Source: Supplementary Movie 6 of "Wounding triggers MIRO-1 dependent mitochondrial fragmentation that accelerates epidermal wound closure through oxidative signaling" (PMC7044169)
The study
The authors wound the epidermis of living young adult C. elegans with a laser or a needle, film the mitochondria and wound closure, and test which genes and signals are involved.

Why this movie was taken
It compares wild type (top panel, labelled WT) with the null mutant miro-1(tm1966) (bottom panel), which lacks MIRO-1, a Rho GTPase of the outer mitochondrial membrane. Both carry Pcol-19-mito::dendra2, which labels the mitochondrial matrix in the adult epidermis. Dendra2 is green; small groups of mitochondria were turned red with a 405 nm laser before wounding so that single mitochondria can be examined. Wounds were made with a Micropoint UV laser. Spinning disk confocal, one image every 10 s; the printed clock, at the right between the panels, runs from 00:00 to 03:10 (read as min:s, which fits 20 frames). Scale bar 10 µm. The wound site is not marked in the first and last frames.

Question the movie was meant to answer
What happens, if anything, to the shape and arrangement of epidermal mitochondria after a laser wound, where and when, and does it differ between wild type and the miro-1 mutant?

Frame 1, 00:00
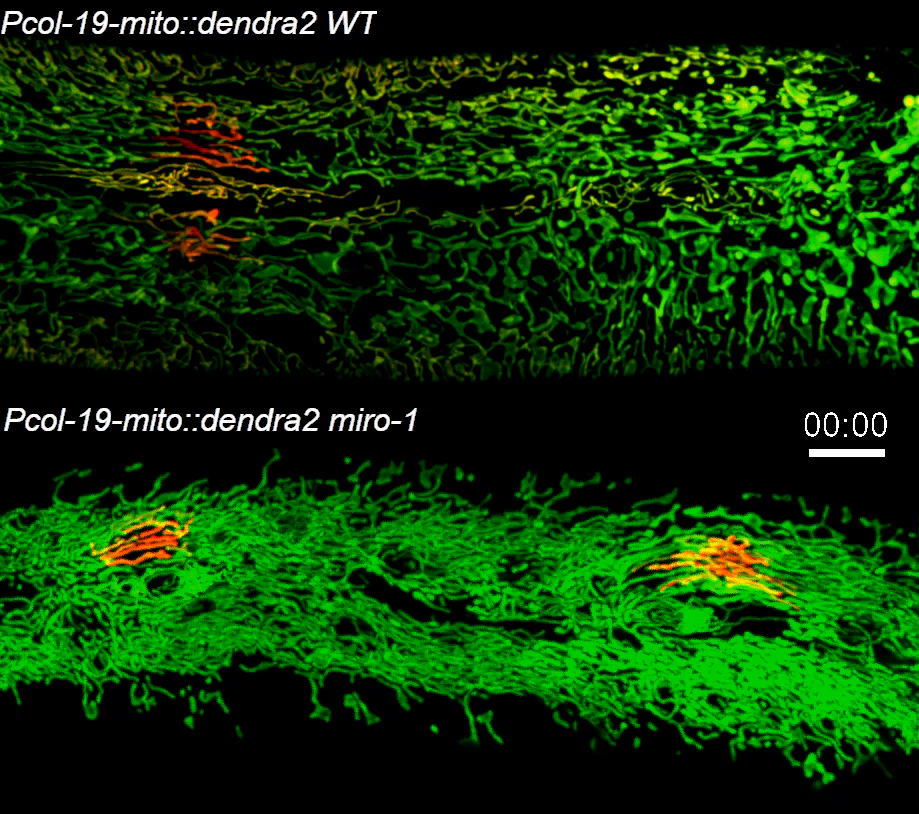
The adult *C. elegans* epidermis is largely one giant syncytium, hyp7, so its mitochondria share a continuous cytoplasm and a breach can affect organelles far from the hole. Mitochondria normally balance fusion against fission. From other work, wounding this epidermis lets in Ca2+, and MIRO-1, which carries Ca2+-binding EF hands, links mitochondria to motors and can influence their shape. The experiment asks whether a wound remodels the network, and whether that needs MIRO-1.

At the clock's start, neither epidermis shows an obvious lesion. The wild-type mitochondria are mostly slender, separate tubules, running lengthwise beside the lateral midline. Toward one end they are thicker, and some are rounded; this could be regional variation, stress or a very early wound response, and one frame cannot decide. The thin filaments along the midline gap probably belong to the seam.

The *miro-1* mitochondria are long tubules, packed more densely and bending around round voids that are probably nuclei, with only sparse strands at the margins. Losing MIRO-1 therefore does not prevent tubule formation, although one animal cannot establish a density difference. Strongly converted Dendra2 fills discrete tubules in both animals, suggesting that their matrices are not broadly continuous with neighbours, so later breaks or fusions can be followed. In the wild type, weaker converted signal also marks the midline filaments and one lateral edge far from the target group, so converted signal alone does not identify a targeted mitochondrion.

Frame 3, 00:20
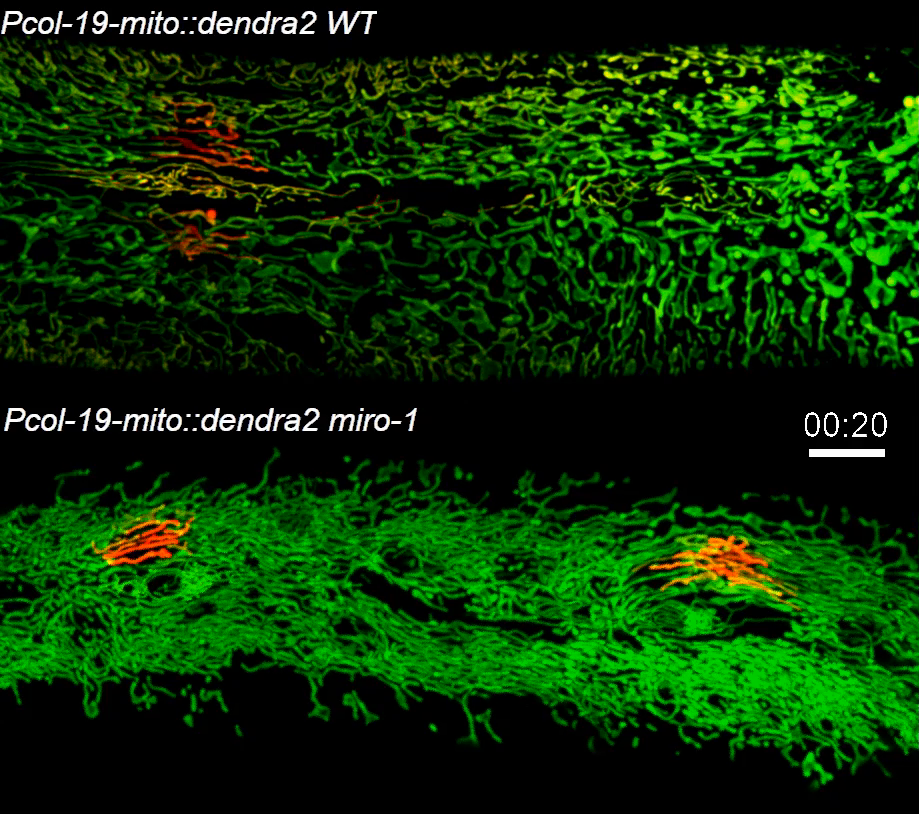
Neither epidermis visibly remodels its mitochondria over these 20 s. Wild-type tubules keep their lengths and courses, and the thicker, partly rounded ones toward one end stay much as they were. That rounding is therefore not advancing quickly; it could be regional variation or a state reached before filming, so it still cannot be assigned to the wound. The *miro-1* tubules also remain long and curve around the same voids, with no local breakage or clearing to mark a lesion.

The converted Dendra2 stays in the same tubules in both animals. Free matrix proteins usually spread through a continuous mitochondrion within seconds, so this strengthens the view that these matrices are separate from their neighbours and shows no detectable fusion yet. The mutant's unconverted signal dims broadly, most likely by bleaching rather than mitochondrial loss.

Either the wound response has not begun in this field, or any early Ca2+ signal has not yet changed mitochondrial shape.

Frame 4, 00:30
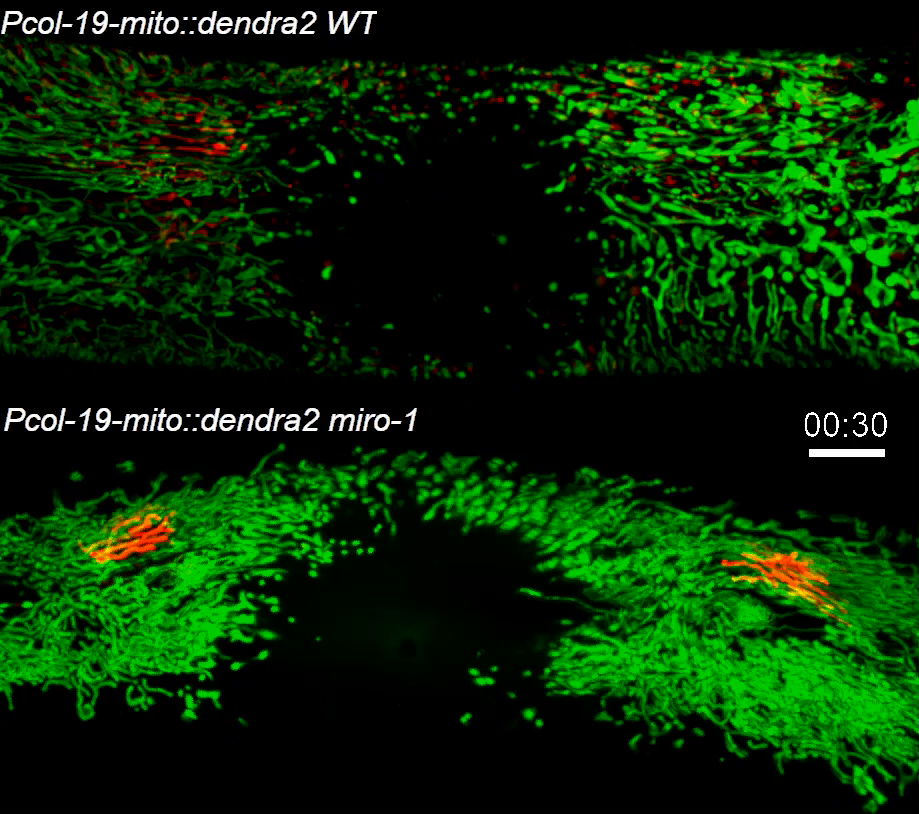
The wound now opens in both animals, between 00:20 and 00:30, so the earlier frames were pre-wound baseline and the wild type's thick, rounded mitochondria were not a response to it. A zone roughly 40 µm wide loses nearly all mitochondrial signal. Displacement explains part of this: one *miro-1* converted group is pushed about 9 µm outward and the other about 2 µm, while the wild type's group moves about 2 µm. Destruction, bleaching and loss of focus could contribute to the rest.

Around the wound, long tubules give way to short rods and beads. Some *miro-1* beads lie in rows, as if tubules divided in place. Such fast breakage could reflect Ca2+-triggered fission, swelling or direct mechanical damage. MIRO-1 is therefore not essential for all early breakage.

Farther out, the genotypes do not yet clearly differ. The converted tubules stay long in both animals, although the wild type's, which lie almost at the margin, begin to thicken and round at their wound-facing ends. The wild type's newly scattered converted-channel puncta probably belong to mitochondria that already carried some converted protein and moved and beaded between the two channel exposures. They would then be neither new conversion nor a second set of organelles, and breakage would be under way within seconds.

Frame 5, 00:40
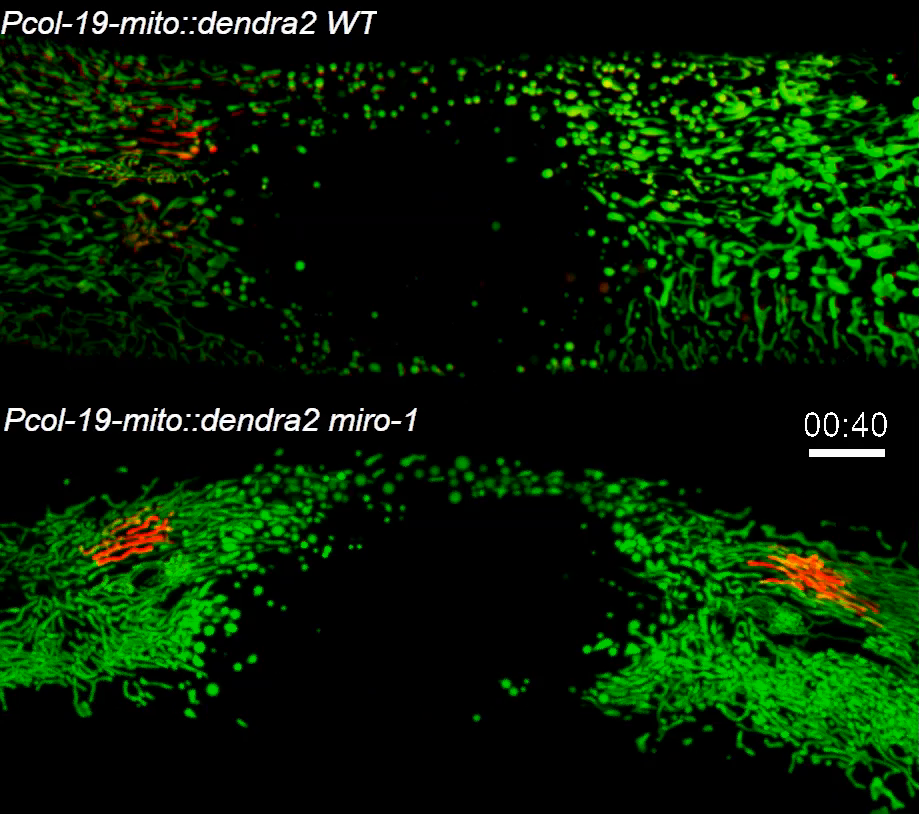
Fragments at both wound margins round up into separate spheres over these 10 s. In *miro-1*, the spheres are wider than the original tubules, so fragments have contracted along their length, perhaps swelling as Ca2+ loads the matrix or membrane potential falls. A thin mitochondrion that projected into the mutant's wound gives way to small beads, consistent with breakage in place.

The genotypes now begin to differ in reach. Wild-type mitochondria become shorter and more separated well beyond the margin, although thin tubules persist near the lateral edges. The converted group shortens and its wound-facing ends swell into spheres, while the rest is still tubular. In *miro-1*, most rounding stays in a narrow rim, and converted tubules remain long. MIRO-1 may therefore help spread fragmentation, but wound severity could also differ. From other work, this response does not need the fission protein DRP-1 (PMC9712903), so conventional fission should not be assumed.

Tissue still shifts outward by about 3–5 µm on one side in each animal, so the wider gap is partly displacement. The wild type's scattered converted-channel puncta now coincide with unconverted beads, so they are rounded mitochondria holding both forms of Dendra2.

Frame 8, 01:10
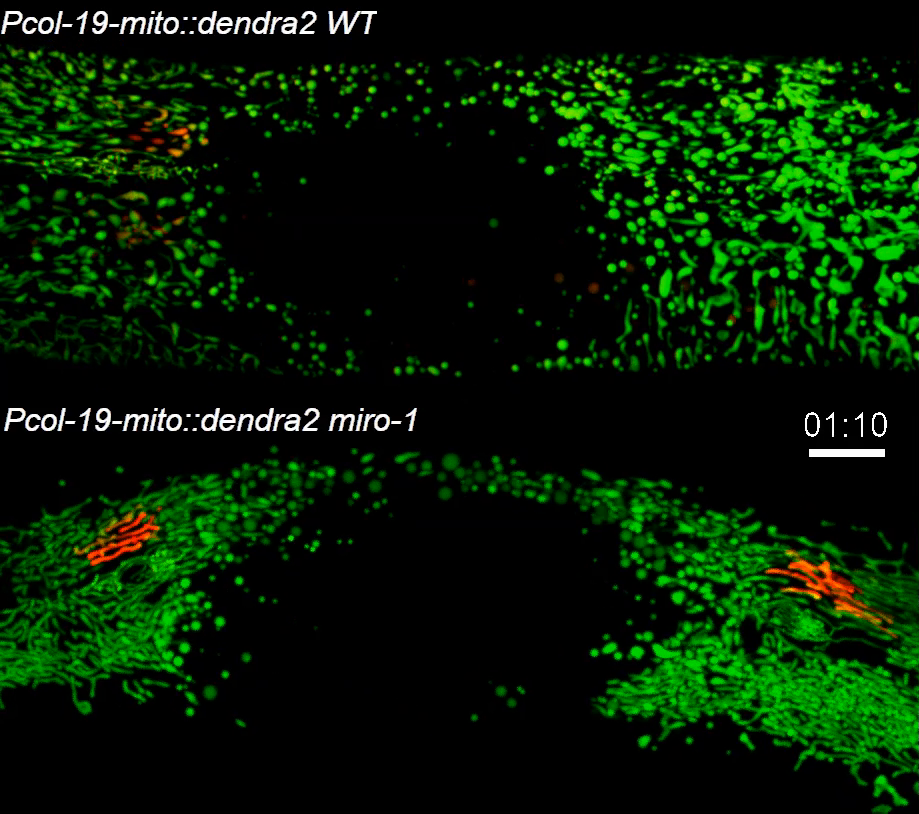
Wild-type mitochondria continue to divide and contract beyond the wound margin. The converted group, still partly tubular at 00:40, is a cluster of short rods, curled pieces and spheres by 01:00 and changes little afterwards. Neighbouring unconverted tubules also shorten and thicken, while the thin network near the lateral edge remains, so the response is graded or regional.

The *miro-1* epidermis fragments further too: on one side, rods and spheres now reach roughly 15–20 µm inward. Its converted tubules stay long and continuous, however. They lie farther from the wound than the wild type's converted group, so distance as well as MIRO-1 loss could protect them. Wild-type unconverted mitochondria at comparable distances make a genotype effect plausible.

Some mutant rim spheres enlarge from about 1.7 to 2 µm across and dim by a third or more, probably because swelling dilutes the matrix protein, though bleaching or a focus shift could contribute. Neither gap visibly closes; the mutant's flanks drift apart by another 1–3 µm each.

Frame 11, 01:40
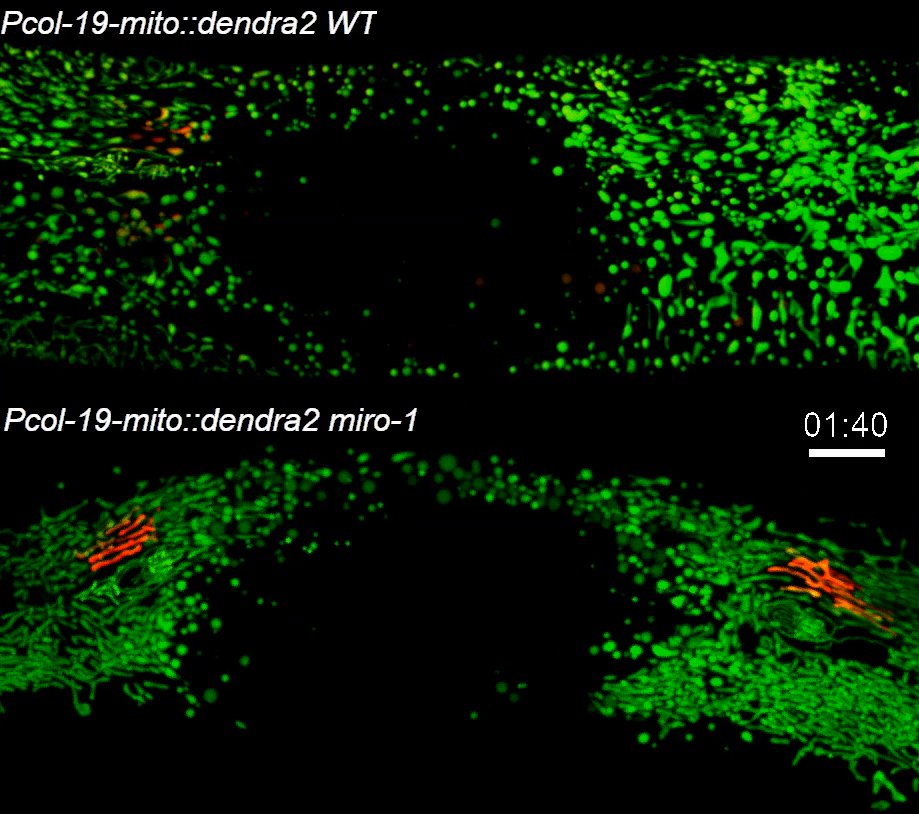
The wild-type epidermis keeps fragmenting, but more slowly than in the first half minute. Beyond one wound margin, tubules running across the body pinch and shorten into rods, ovals and beads lying along their former courses, which favours division in place over transport. Some thick, branched mitochondria persist. On the opposite flank, lengthwise tubules become shorter and more isolated, the converted fragments round slightly, and a thin network survives near one lateral edge. That uneven response suggests that local Ca2+, attachments or mitochondrial state modify fission.

In *miro-1*, rods and spheres remain concentrated on the wound-facing side, while both converted groups stay long and continuous. The difference in reach therefore persists and is not just a brief delay, although distance and wound severity remain uncontrolled.

Converted Dendra2 shows no obvious spread to neighbours, so fusion is not rebuilding the network. Neither wound closes. A few dim converted-channel spheres beside the wild-type wound drift about 1 µm past stationary mitochondria, so they may lie in another layer, perhaps as gut granules.

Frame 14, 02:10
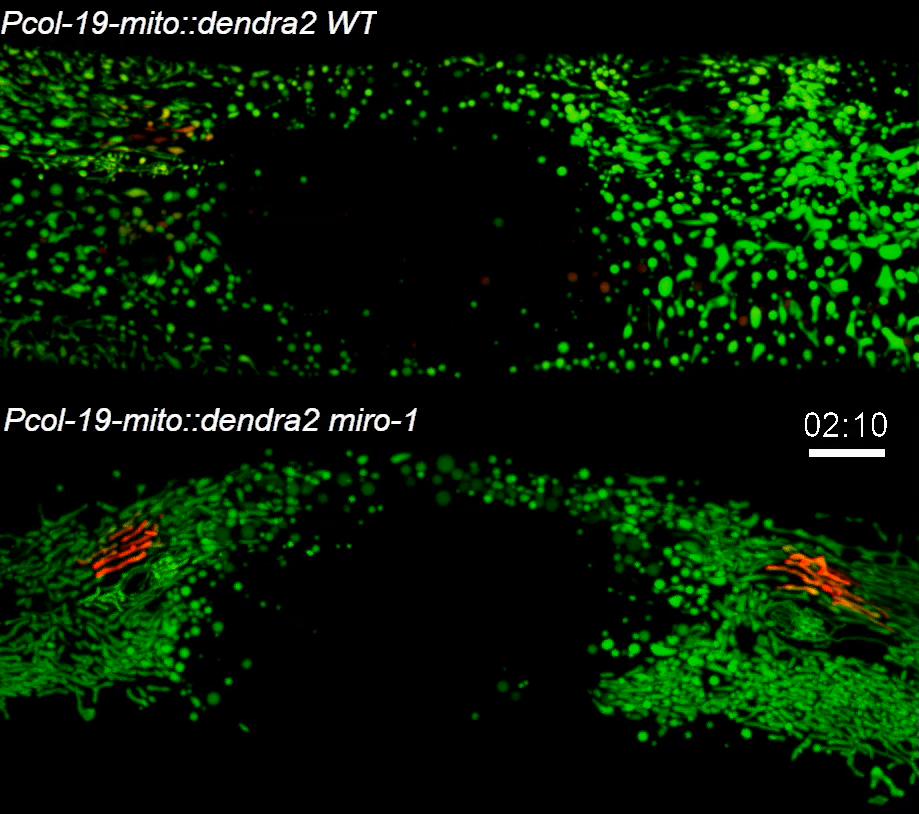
The wild-type response now breaks up more of the mitochondria that had been partly spared. The thin network near one lateral edge, still partly connected at 01:40, separates into more and shorter pieces, and the fine filaments along the midline look slightly more beaded, though tangles of them persist. Neither region dims or blurs, so this breakage is unlikely to be a focus effect. Across the wound, the remaining crosswise rods shorten into ovals and beads, so that fewer than a tenth are still clearly elongated, while some thick, branched mitochondria persist. This late, gradual spread suggests that fission, or contraction of already separate pieces, outlasts the initial injury, probably through sustained Ca2+ or other signals.

The *miro-1* epidermis changes little. Its rim spheres persist, tubules just behind them stay elongated, and both converted groups remain long. The contrast between genotypes therefore widens, consistent with MIRO-1 promoting the spread of fragmentation, though wound severity could still differ.

Neither animal shows clear refusion or wound closure; tissue shifts stay below about 1 µm.

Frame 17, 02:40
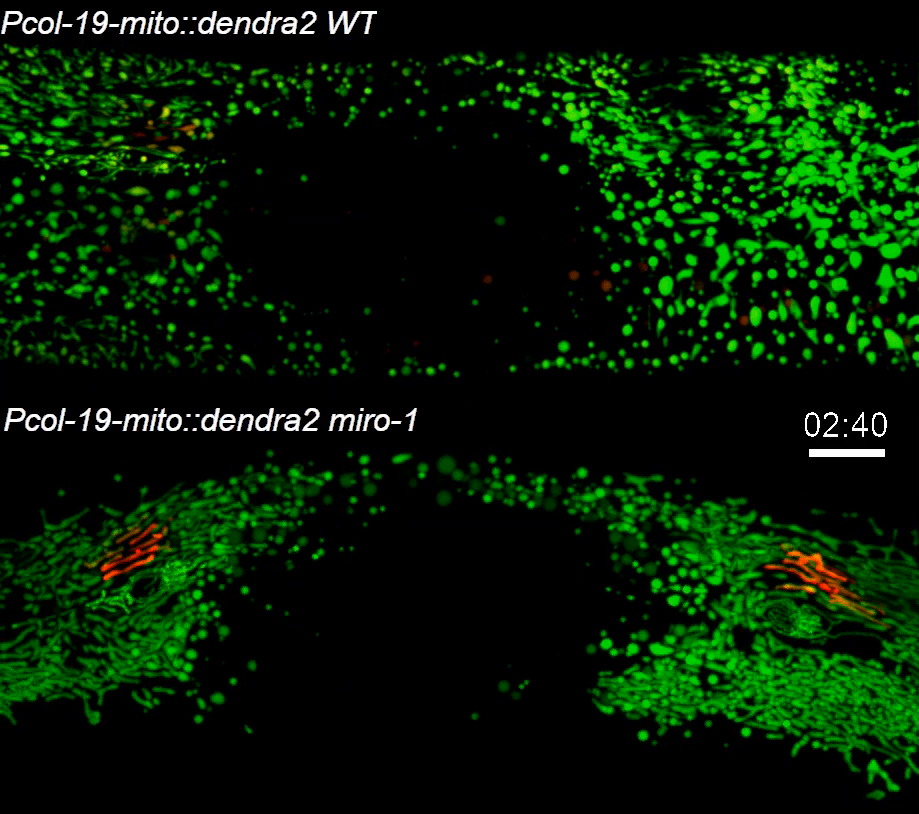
The wild-type response is approaching a plateau: most mitochondria are already short rods, ovals or spheres, and these keep their positions and shapes over 30 s. The lateral-edge remnants become slightly more isolated, and the midline filaments stay beaded. Some thick, irregular mitochondria still resist division, so fragmentation is extensive but incomplete. Probably few long tubules are left to divide, or the signal driving fission is falling.

In *miro-1*, mitochondria behind the rim remain elongated. One flank moves about 1 µm toward the wound, carrying its converted tubules along without breaking them, and the opposite flank also creeps inward, by only about 0.3 µm. Because neighbouring tubules move together, this is tissue displacement, not mitochondrial transport. It could be elastic recoil, body movement or the start of closure; the uneven motion and the lack of a wound-edge marker leave these unresolved. Small gaps now separate more tubules on the faster flank, but a focus change could produce this.

Converted Dendra2 still shows no clear transfer to neighbours, so refusion is not evident in either animal.

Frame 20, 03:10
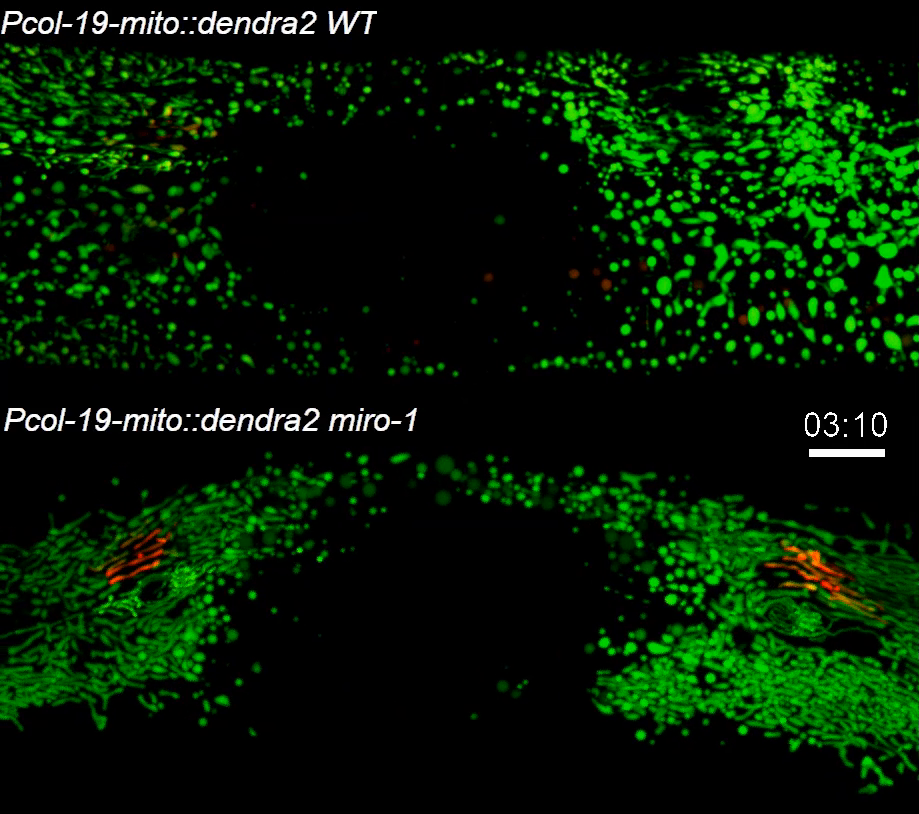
Wild-type fragmentation has essentially reached a plateau: rods, ovals and spheres hold their shapes and positions on both sides of the wound, with only slight further rounding, and neither animal shows clear refusion. Converted Dendra2 fades in both animals, including the intact *miro-1* tubules, so bleaching is likelier than matrix loss from the wild type's fragments.

In *miro-1*, one flank creeps about another 1 µm toward the wound, with rim spheres, nuclear void and converted tubules moving together, while the other advances about 0.3 µm. The flanks have come roughly 3 µm closer along the body since 01:40, by recoil, body movement or early closure. Its unconverted tubules show no clear further shortening, and the converted tubules stay long on both sides.

About 2 min 40 s after wounding, both gaps remain open. Fragmentation began within 10 s in both animals, but spread widely only in wild type. MIRO-1 thus seems dispensable for damage near the wound yet probably promotes its spread, perhaps by coupling Ca2+ to a change in mitochondrial shape. One animal per genotype, with different starting networks and uncertain wound severity, cannot prove this.

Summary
The adult epidermis is mostly one syncytium, hyp7, so local damage can affect mitochondria throughout a shared cytoplasm. Until 00:20, wild-type mitochondria are mainly slender tubules, thicker and partly rounded toward one end, while *miro-1* mitochondria are long and densely packed. The laser wound appears between 00:20 and 00:30 in both, leaving a gap of about 40 µm that widens to about 50 µm by 00:40 as tissue recoils, and tubules at its margins are already rods and beads. By 00:40 many of these round up.

In wild type, the converted group, almost at the margin, is still long at 00:30 and broken by 01:00. Crosswise tubules and much of the lateral-edge network follow by about 02:10, and then change slows to a plateau. Fragments mostly stay along former tubule courses, so breakage in place fits better than transport. In *miro-1*, rounding occupies the margin and extends roughly 15–20 µm inward on one side, but tubules beyond it, including both converted groups, remain elongated through 03:10. Sustained Ca2+ probably drives the spread, but it was not imaged. Neither animal shows clear refusion or wound closure, although the *miro-1* flanks creep about 3 µm closer after 01:40.

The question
Wounding rapidly converts tubular mitochondria into rods and spheres, first at the margin (00:30–00:40). In wild type this spreads across most of the field, to about 40 µm on one side (01:10, 02:10, 03:10). In *miro-1* it stays mainly near the wound, with long tubules farther out in the same frames. Beyond about 20 µm from the margin, free mitochondrial ends per unit length rise about 1.6- to 2.4-fold in wild type but 1.0- to 1.6-fold in *miro-1*. The movie clearly shows wild-type fragmentation and a difference between these two animals, but only partly answers whether losing MIRO-1 causes it. There is one animal per genotype, starting networks differ, and the mutant's converted groups lie roughly 10–20 µm from the wound. Reach also varies within wild type: in the wild-type animal of Supplementary Movie 5, with a gap of similar width, most tubules beyond about 20 µm survive two minutes after wounding. A review of this laboratory's work does report that the spread requires MIRO-1 but not DRP-1 (PMC9712903). A matrix marker also cannot prove that outer membranes separated, so a change of shape without complete fission remains possible.

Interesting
1. Fine filaments along the wild-type midline stay tangled on one flank through 03:10, when neighbouring mitochondria have rounded, but they bead at their wound-facing ends and, on the other flank, by 00:40–01:10. Thin coiled filaments also persist beside a *miro-1* nuclear void. These may belong to the separate seam syncytium, where the response might be weaker or slower. Midline filaments near the wound bead quickly in Supplementary Movies 5 and 10, so the seam is not simply protected. Confidence: low. Test: label seam membranes and image Ca2+ in seam and hyp7 separately.

2. Some *miro-1* rim spheres widen from about 1.6 to 2 µm, mostly by 01:10, and lose half or more of their brightness by 03:10, suggesting matrix swelling that needs no MIRO-1 and may differ from the distant fragmentation. Confidence: moderate for swelling, low for two mechanisms; bleaching and defocus could contribute. Test: image z-stacks with outer-membrane and membrane-potential markers, in *miro-1* and *mcu-1* mutants.

3. Wild-type crosswise tubules near one lateral edge include many elongated ones at 01:10 but are mostly ovals by 02:10. Cytoskeletal or muscle-attachment structures may delay their breakage. Confidence: moderate for the delay, low for its cause. Test: co-image microtubules and hemidesmosomes, then perturb each before wounding.

